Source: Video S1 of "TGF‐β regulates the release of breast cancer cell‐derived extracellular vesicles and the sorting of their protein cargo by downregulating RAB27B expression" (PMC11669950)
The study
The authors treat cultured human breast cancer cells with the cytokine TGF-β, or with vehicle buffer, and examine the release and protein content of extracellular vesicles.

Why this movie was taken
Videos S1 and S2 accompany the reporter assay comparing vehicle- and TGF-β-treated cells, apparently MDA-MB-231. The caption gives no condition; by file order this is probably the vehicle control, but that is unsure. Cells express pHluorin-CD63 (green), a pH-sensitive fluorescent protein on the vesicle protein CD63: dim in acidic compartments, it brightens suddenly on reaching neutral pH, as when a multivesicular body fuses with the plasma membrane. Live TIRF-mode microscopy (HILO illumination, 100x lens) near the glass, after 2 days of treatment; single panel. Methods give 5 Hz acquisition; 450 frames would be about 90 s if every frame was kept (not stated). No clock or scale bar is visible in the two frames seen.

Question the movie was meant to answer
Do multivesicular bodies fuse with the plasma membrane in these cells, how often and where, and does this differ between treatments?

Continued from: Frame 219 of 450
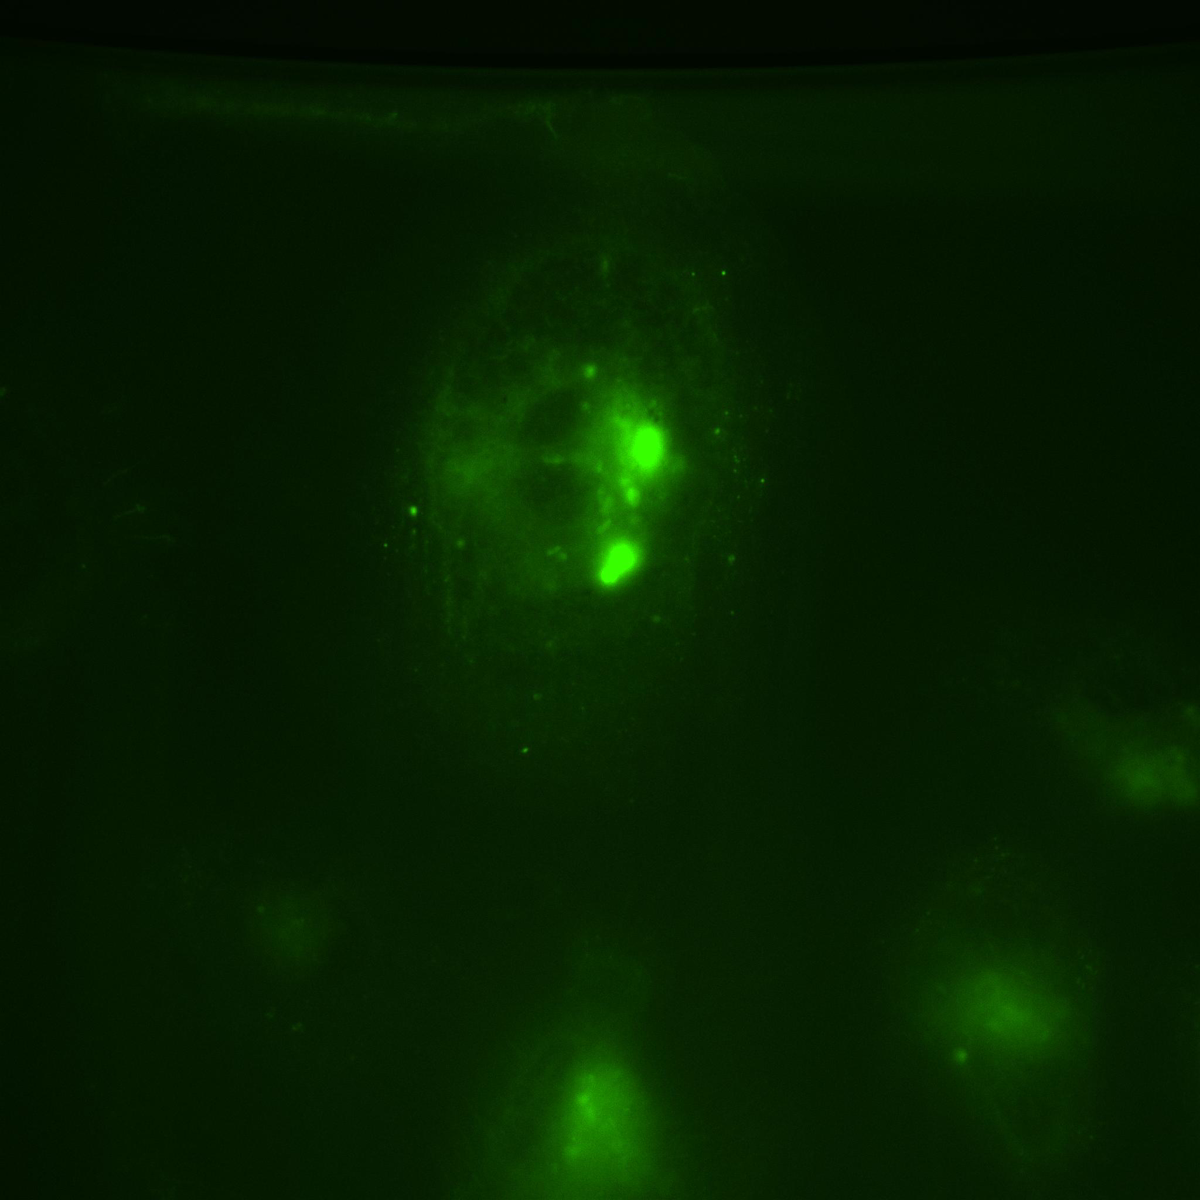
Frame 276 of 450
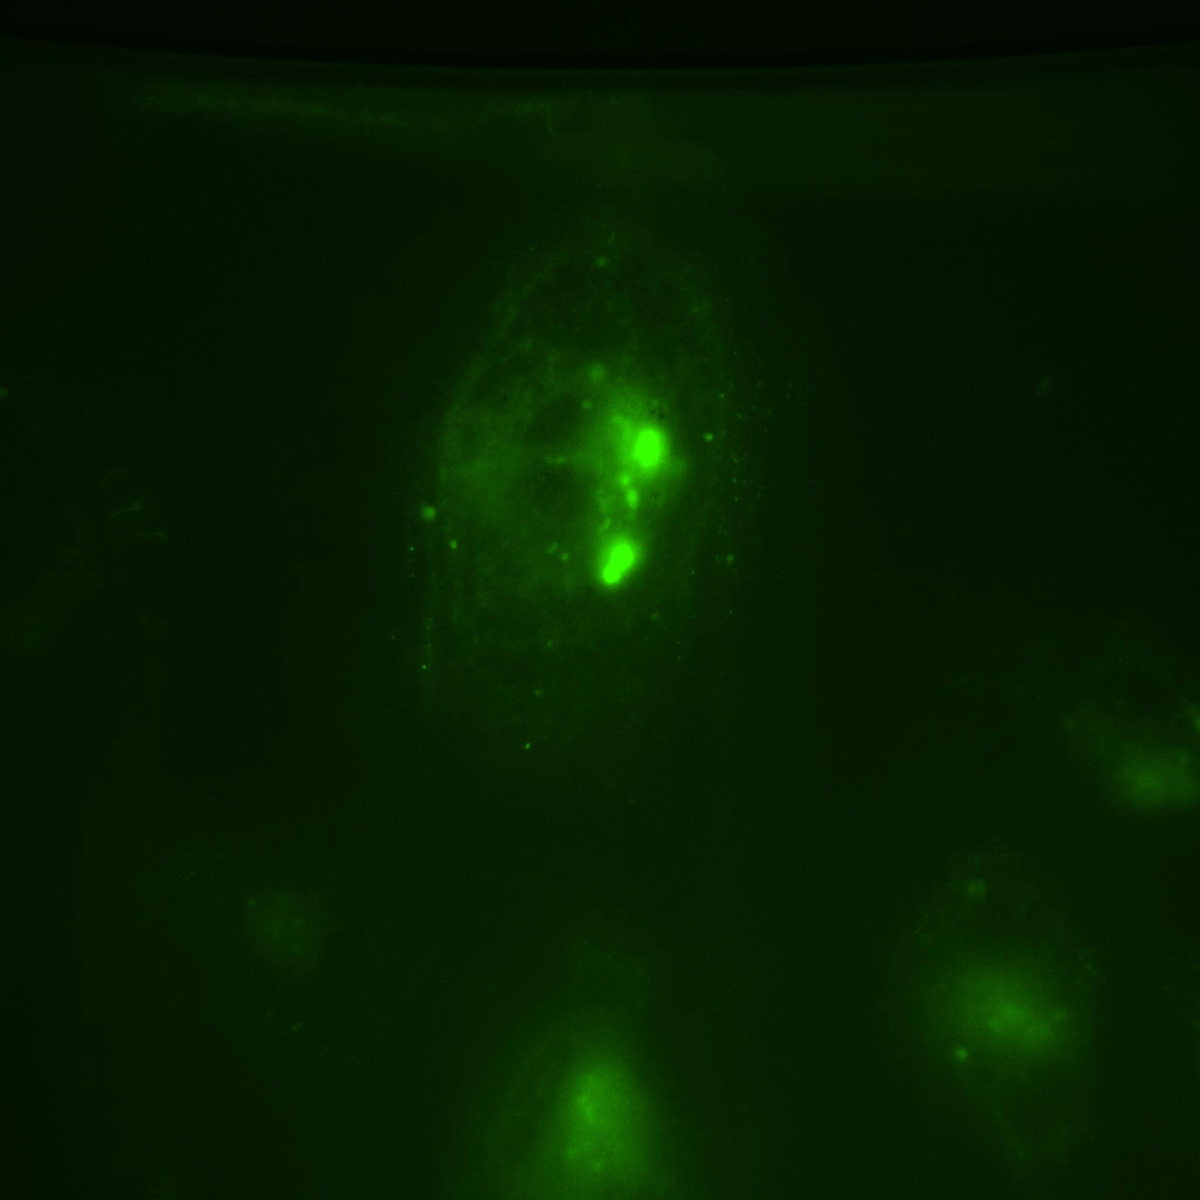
The central cell flashes again at its upper-right margin, just after the interval opens and near the previous flash, and once more about 6 s later, lower on the same side, if every frame was kept at 5 Hz. Both appear within one or two frames, stay mostly compact and halve in about 0.8–1.2 s, so this stretch of margin is probably a favoured site for CD63 compartments to fuse. The lower-right neighbour also flashes once near its upper margin, for about 1 s.

Close by in that neighbour, a broad, blurred CD63 spot grows within about 2 s and persists. It lies near the faint trace of the earlier candidate; its gradual onset, blur and recurrence favour an endosome moving in depth over fusion.

The left side of the central cell is probably still retracting, with its membrane folding or lifting. CD63 along the left and upper margin resolves into a continuous curved line, while the left-edge punctum creeps inward faster than before and blurs as it goes. Slight focal drift may contribute, since the punctum above the ovals softens too. The punctum just inside the margin shifts slightly outward and then holds, so compartments there may move independently of the edge.

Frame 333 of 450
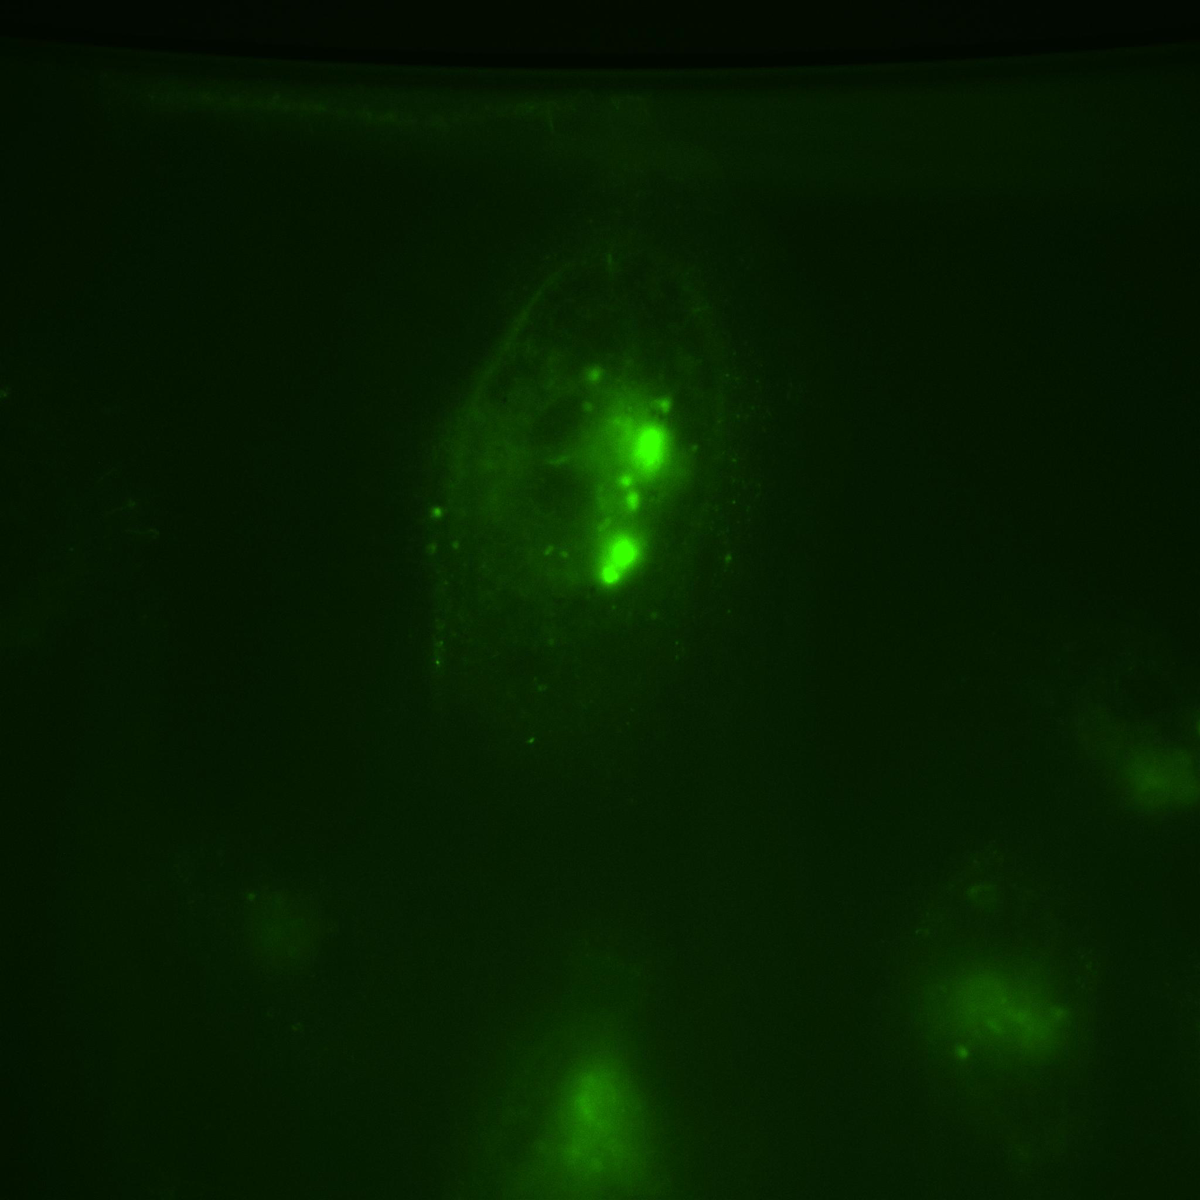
A CD63 compartment appears to separate from the upper perinuclear mass of the central cell. The mass bulges on its outer side, draws out to a point, then rounds up again, and a compact punctum is left just above it within about 5 s, if every frame was kept at 5 Hz, and persists. This sequence looks more like transport, perhaps a motor pulling an endosome away along a microtubule, than fusion at the plasma membrane. True fission and the departure of a neighbour that was merely overlapping cannot be told apart. The lower mass also divides into clearer lobes, supporting packed, separate compartments.

Peripheral flashes become sparse: only one clear one appears, low on the right side of the central cell, rising in a frame or two and halving in about 0.6 s.

In the lower-right neighbour, the recurrent spot widens and dims, sharpens again, then becomes a faint ring by the end. CD63 spreading after fusion is possible, but repeated switching between compact and ring-like fits a large endosome moving through focus better.

The central cell's left-edge puncta keep moving inward while its margin line sharpens, consistent with slow retraction.

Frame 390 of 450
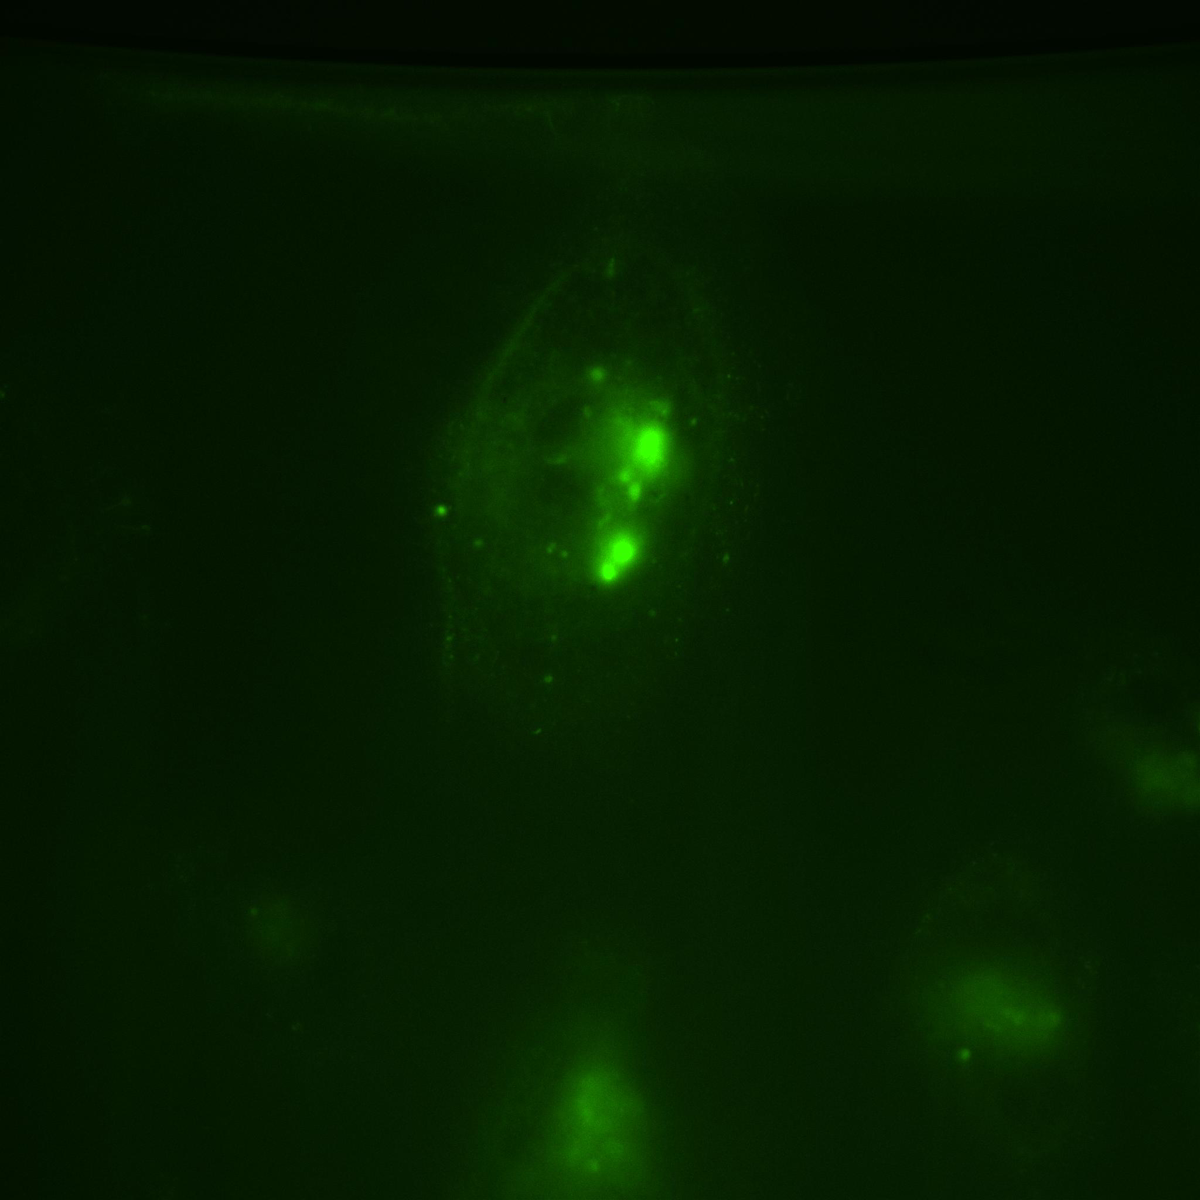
The central cell is drawing in its margin from several sides, not just the left. Puncta along the left and lower edges and the short thread at its upper tip creep toward the cell centre, while the perinuclear masses hold nearly still and the right edge barely shifts. Slow actomyosin-driven retraction or retrograde flow carrying surface CD63 is a likely cause. One punctum inside the left margin travels several times farther inward than its neighbour at the edge, so it is probably an endosome moving on its own, perhaps by motor transport.

The compartment above the upper perinuclear mass stays close by, then blurs into a dim cluster, so the earlier separation did not lead to sustained departure. The ring in the lower-right neighbour disappears within about 2 s, if every frame was kept at 5 Hz, without visibly widening; this leaves CD63 dispersal or an endosome leaving the illuminated layer possible. No new convincing fusion appears.

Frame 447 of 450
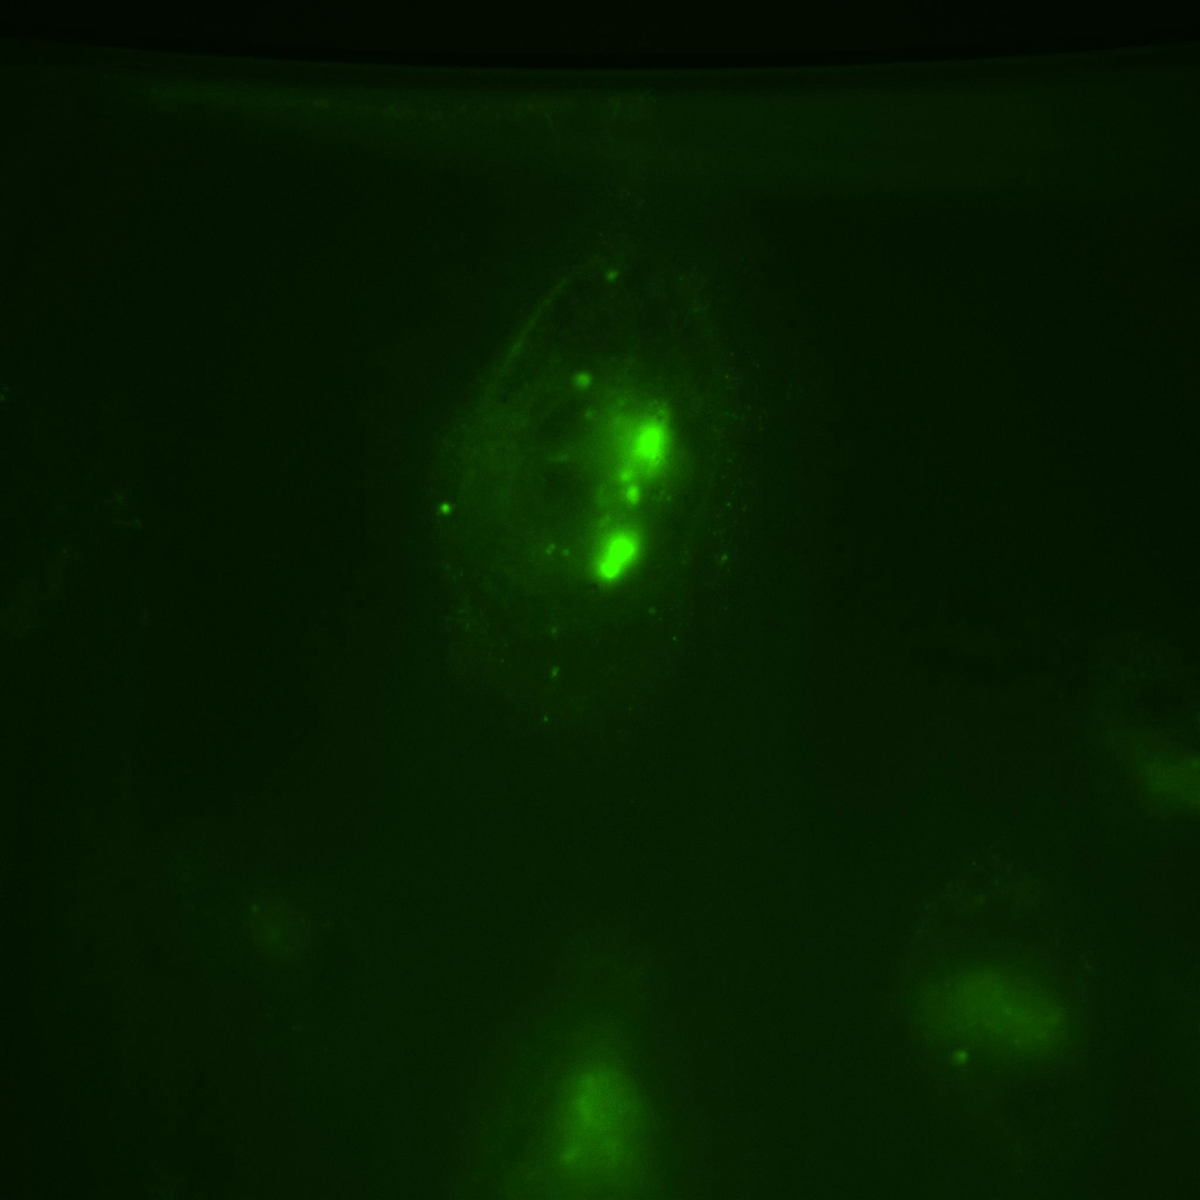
The central cell flashes again at its periphery: twice at the upper-right margin, in the region that flashed before, and once in its lower part. Each appears within one or two frames. The first stays compact and halves over about 2 s, if every frame was kept at 5 Hz; the lower one halves in about 1 s and widens as it fades, as CD63 spreading in the membrane after fusion would. Fusion is therefore likely, although the size of the fusing compartments is not resolved.

The cell also keeps pulling in its margin. Puncta at its left and lower edges creep inward while the right edge barely moves. At the upper tip, the CD63 thread divides: its outer part swings aside and drifts along the left margin, while the inner part condenses into a compact punctum that brightens gradually over about 5 s. This slow growth fits membrane folding or an arriving endosome better than a fusion.

Inside, the endosome above the ovals drifts unevenly away from the upper perinuclear mass. The mobile one inside the left margin runs quickly inward and fades within about 2 s, probably leaving the illuminated layer. The lower mass's lobes blend together; overlap or defocus could mimic merging.

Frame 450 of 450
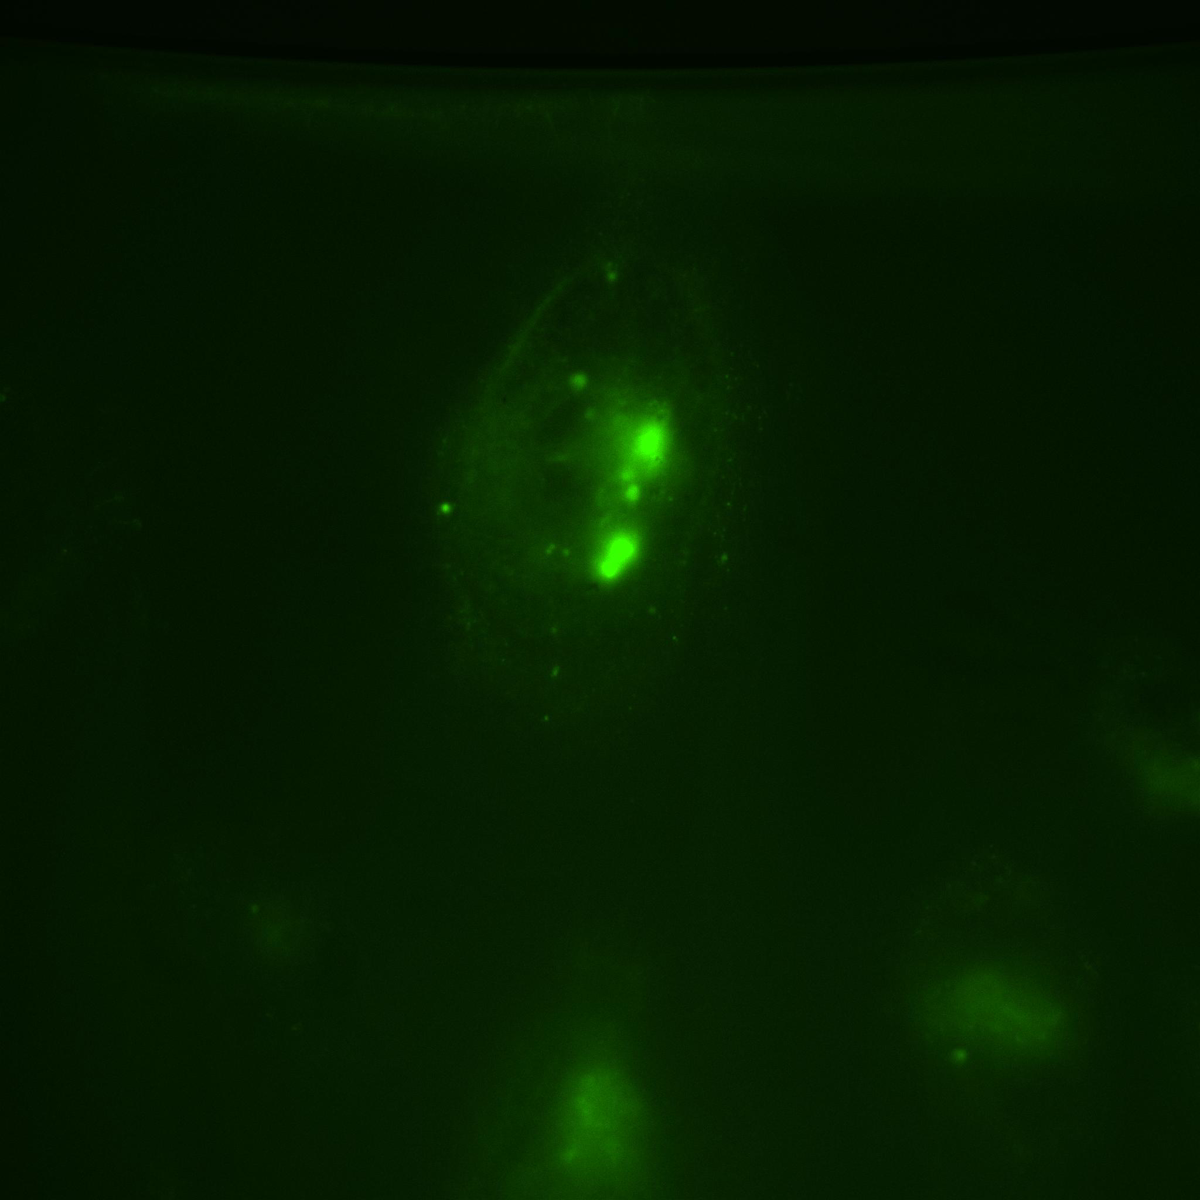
The CD63-bearing membrane at the central cell's upper tip is still reshaping in these last moments, about 0.6 s if every frame was kept at 5 Hz. The compact punctum there keeps its place and nearly all its brightness, but becomes forked on its outer side and ends with a faint second spot just beyond it, toward the tip. Discrete parts and a steady main spot argue against CD63 spreading from a fusion. Retracting membrane that is folding or breaking up is more likely, though two small endosomes separating or tilting in depth would look similar.

The endosome above the ovals moves steadily farther from the upper perinuclear mass, several times faster than its average over the preceding seconds, as motor-driven transport in short runs might produce. The perinuclear masses, the left-edge punctum and the neighbours' CD63 pools hold steady, and no new flash appears in this short interval.

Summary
These breast cancer cells load CD63 into endosomes and the plasma membrane. Acid quenches pHluorin, so visible internal CD63 lies in near-neutral or weakly acidic compartments, or is abundant enough to show despite quenching. Times assume 5 Hz with every frame kept.

At the start, the central cell has a thin CD63-bearing margin, scattered puncta and bright perinuclear masses. A single refocusing step (frames 7–8) brings internal compartments into view, and the surface haze then dims, mostly through bleaching. Brief point-like flashes recur around the cell's periphery from frame 42 to 431. Endosomes meanwhile appear, shift and fade slowly, as expected of transport in depth. The lower perinuclear mass becomes two-lobed by frame 162, separates into distinct lobes by about frame 321 and blends by 447.

Puncta at the left and lower edges creep inward, while those on the right move little, and a line of CD63 sharpens along the upper-left margin. The cell is probably retracting unevenly, with retrograde flow as an alternative.

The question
Fusion probably occurs repeatedly. I count about 19 abrupt flashes in the central cell, roughly 13 per minute, and one clear one in the lower-right neighbour. Each rises within one or two frames and halves in 0.4–2 s. Some widen as they fade (frames 42, 52, left margin at 139, 187, 431), as CD63 spreading in the membrane would; others stay compact (216, 396). About 13 of the 19 lie along the central cell's right and upper-right side; most others lie in its lower part. Flashes over the bright cell centre would be missed. In HeLa cells multivesicular-body signals lasted about 107 s on average and a membrane carrier's 2 s (PMC5839777), so some flashes may be smaller CD63 carriers; vesicles briefly touching the glass are a weaker alternative. Slower candidates, such as the upper spot (48–105) and the neighbour's recurring spot and ring (135–333), fit endosomes moving in depth better. Video S2 also shows flashes, about six clear ones, but it is dimmer, bleaches faster and shows different cells, so one field each cannot show a treatment effect.

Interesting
First, flashes gather on the side that barely retracts: the left-edge punctum travels inward about five times farther than a right-edge one. Secretion may be polarised toward the stable side; migrating HT1080 cells deposit CD63 vesicles at their front (PMC7190671). Longer tracking with a membrane dye and a pH-insensitive second tag would test this.

Second, CD63 deposits differ. The branched thread at upper right and clusters beyond the right margin stay fixed as the cell changes, as material on the glass would. Threads beyond the left side slide steadily away from the central cell while an isolated dot nearby stays still; they may belong to another retracting cell or be retraction fibres under tension. TSPAN4 labelling and electron microscopy could identify them.

Third, the lower perinuclear mass changes between blended and lobed. Its compartments may tether, fuse and separate, or merely overlap; confidence is low because the brightest cores are saturated. Fast three-dimensional imaging with LAMP1 and a pH sensor could decide.

